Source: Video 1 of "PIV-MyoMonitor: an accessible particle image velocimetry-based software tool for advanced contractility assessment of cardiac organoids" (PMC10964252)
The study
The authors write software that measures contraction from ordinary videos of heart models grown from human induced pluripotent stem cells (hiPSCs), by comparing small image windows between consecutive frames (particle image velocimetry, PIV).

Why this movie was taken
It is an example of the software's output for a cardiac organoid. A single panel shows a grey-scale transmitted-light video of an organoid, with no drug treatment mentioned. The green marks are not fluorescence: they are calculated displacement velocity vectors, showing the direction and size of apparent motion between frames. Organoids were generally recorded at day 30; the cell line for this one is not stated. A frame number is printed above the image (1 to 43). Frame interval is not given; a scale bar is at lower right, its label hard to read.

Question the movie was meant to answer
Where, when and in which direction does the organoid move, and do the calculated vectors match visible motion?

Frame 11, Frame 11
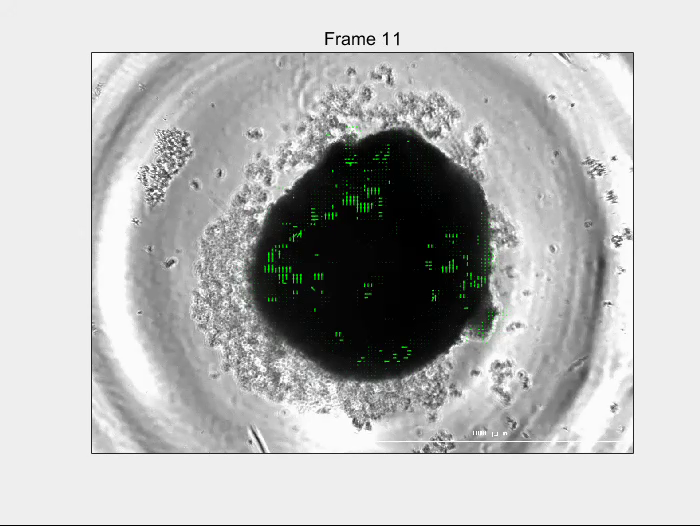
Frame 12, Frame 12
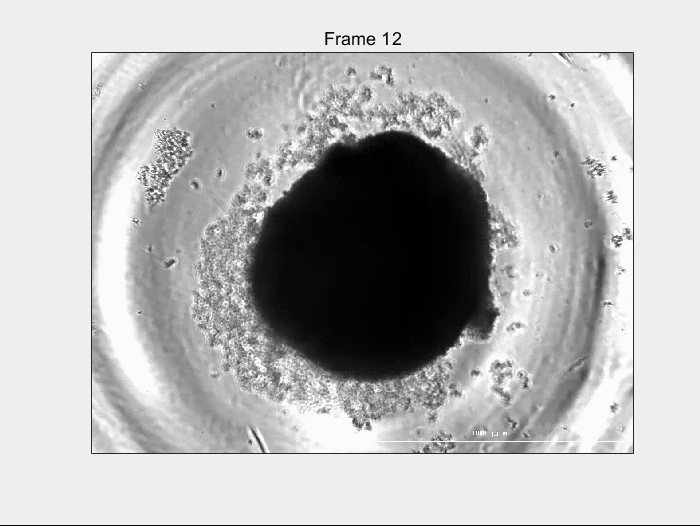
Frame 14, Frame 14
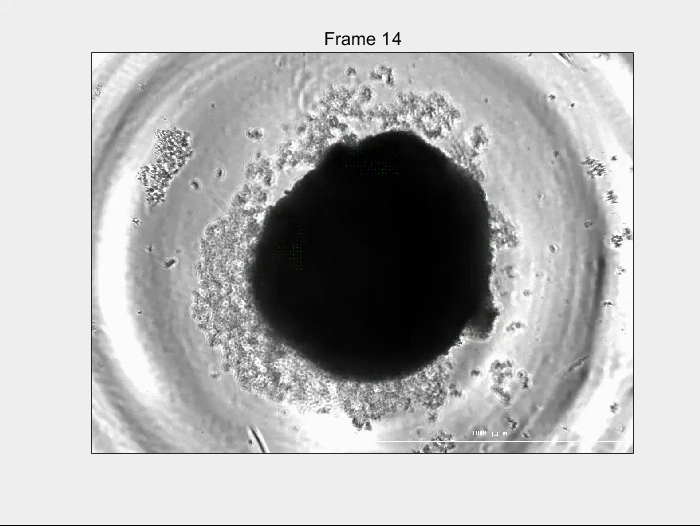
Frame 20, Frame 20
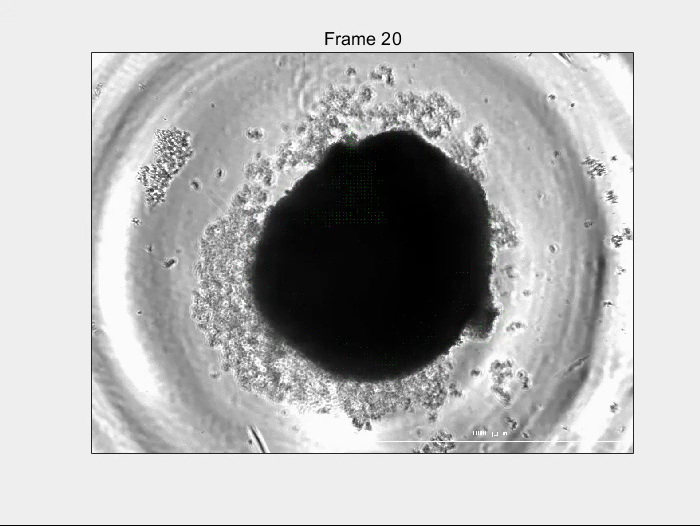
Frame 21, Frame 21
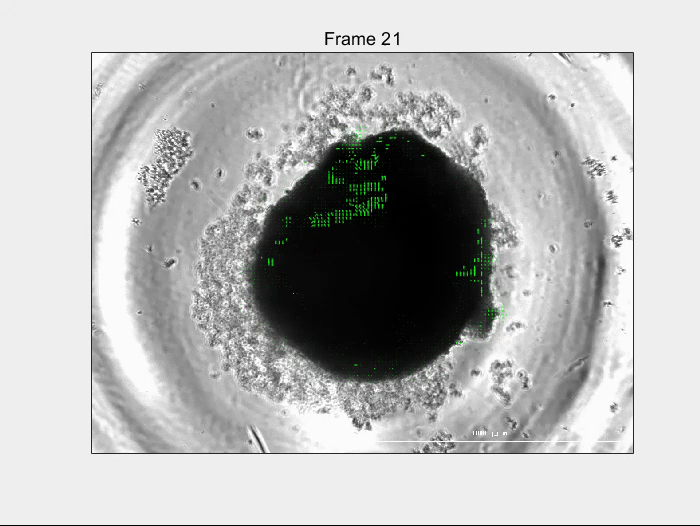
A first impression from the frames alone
An 11-frame picture refresh runs almost in step with the beat and produces core vectors that look like contraction. Seen: core-wide vector bursts occur at frames 11, 22 and 33, each one frame before a picture-wide refresh at 12, 23 and 34. Counted from frame 1, refreshes at 1, 12, 23 and 34 fit a fixed 11-frame cycle, as video key frames would. The organoid's own cycle is 11 to 12 frames, so the two rhythms almost coincide. After frame 22 the rim does not move, although vectors fill the core. Inference: part of each velocity peak is a codec pulse that would look like a regular heartbeat even in dead tissue. The real rim movements at 10, 22, 24 and 35 fall off the refreshes, so the beat itself is not an artefact. For the method, the risk is that beat rate, peak height and phase labels are partly set by compression.

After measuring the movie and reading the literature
Once-per-second video refresh mimics heartbeat in organoid core
In this heart-organoid movie the three largest bursts of motion arrows in the featureless black core come every 11 frames (about one second) while the edge beats every 12 frames, so part of the plotted "beat" is probably a video refresh, most likely from compression of the input, that the software reads as movement.

What could not be tested comes first: the input video and its key-frame list are not available, so the cause below is inferred.

The organoid is opaque. Inside its outline there is almost no texture, so window matching has little real pattern to follow. Do arrows in that black core report heart muscle or video?

The edge is an independent clock. It hops at pairs 9->10, 21->22 and 33->34, one beat every 12 frames. The three largest bursts of core arrows come at 11, 22 and 33, every 11 frames. The rhythms slide past each other: the burst lags the stroke by two frames, then one, then none. At 22->23 top and bottom edges are still to within 0.1 px, yet the core fills with arrows. This clean case is one of three. Large core bursts also occur off the cycle, at 21, 23 and 34, so refresh is not their only source.

At the same three pairs the grain of the empty well is replaced. I first took this as proof of key frames in the input. It is not: the drawn word "Frame" refreshes at the same pairs, so the published file has its own. The arrows, however, were calculated before that file was written. In a second organoid the cycle is 9 frames. At 5 of 5 refresh pairs, 37-58% of arrows lie in the core, against at most 26% in 14 other arrow-rich frames, although some beat frames hold more core arrows in absolute terms. Axis times make both cycles about one second (inference).

A motionless synthetic organoid with a key frame every 11 frames gave false core motion at 11, 22 and 33; a 7-frame cycle moved it, and without repeated key frames it vanished. The false motion weakened to 0.1 px by the third pulse and did not reproduce the tall real peak at 33.

The consequence is for labels and heights in these examples. Figure 1D, from this recording, marks contraction at 0.9, 2.0 and 2.9 s. By the edge, the second is a return stroke and the first probably is. The third and tallest falls on a refresh, though its edge excursion is smaller than the second beat's. The tallest peak in Figure 2B also falls on a refresh pair, along with real motion.

The authors already warn of core noise peaks and advise masking, but blame darkness. The first reader is right about the coincidence and probably about the cause, and wrong that all edge movements avoid refreshes. "Regular heartbeat in dead tissue" is untested in real tissue. The beat is real.

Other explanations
(a) Genuine core contraction (about 5%). For: bursts lie near beats. Against: almost still rim at 22->23; 11 not 12 frames; no texture to track.
(b) Low-texture correlation noise, or blocks redrawn because of motion, without input key frames (about 12%). For: large core vectors also at 21, 34 and in S5 beat frames; the authors blame darkness; stillness of the rim was shown at only 1 of 8 refresh pairs. In S4 the projected area changes by 35-71 px at refresh pairs, less than the 95-198 of most strokes but not zero. Against: exact 11- and 9-frame repeats, and the clean split in core share in S5.
(c) Another one-second instrument event, e.g. exposure (about 8%). For: the well brightens by 2.2 grey levels at 23 and stays so. Against: no such step at 12 or 34.
(d) Refresh only in the published file, match with vectors by chance (about 3%). For: static text refreshes too. Against: vectors were computed before that file was written, and 8 of 8 pairs match.

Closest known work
PMC10964252 (source, opened) is nearest: same location of noise and same remedy. Left as new: a fixed one-second period in 2 of 2 testable recordings, a likely compression cause, and its mark on the paper's example graphs.
PMC10799933 (opened by keyword only): compares contractility programs in single cells and cardioids and finds one failing on cardioids; the passages returned do not mention codecs.
PMC5805275 MUSCLEMOTION (not opened): contraction software, compression not checked.
PMC13667622 (not opened, abstract opening): says compression can distort pulse waveforms read from faces.
That lossy compression disturbs motion measurement is general knowledge; I opened no paper showing it for PIV. Six searches showed no paper on key-frame pulses in cardiac PIV, a limited search.

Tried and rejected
Visible refresh as proof of input key frames: rejected, static text refreshes too. Projected area as the S1 beat measure: changes only about 0.4% and overlay-contaminated, so edge positions were used. Overlay-free core pixels as a codec test: only 6,946 of about 31,000 remain at frame 33 and overlay leaks in. Numerical core/rim split of the S2 heatmap failed on memory; by eye, frame 22 fills the core with no clear rim ring. Stillness of the rim in S5 at refresh pairs: not established. S15 cannot test core vectors.

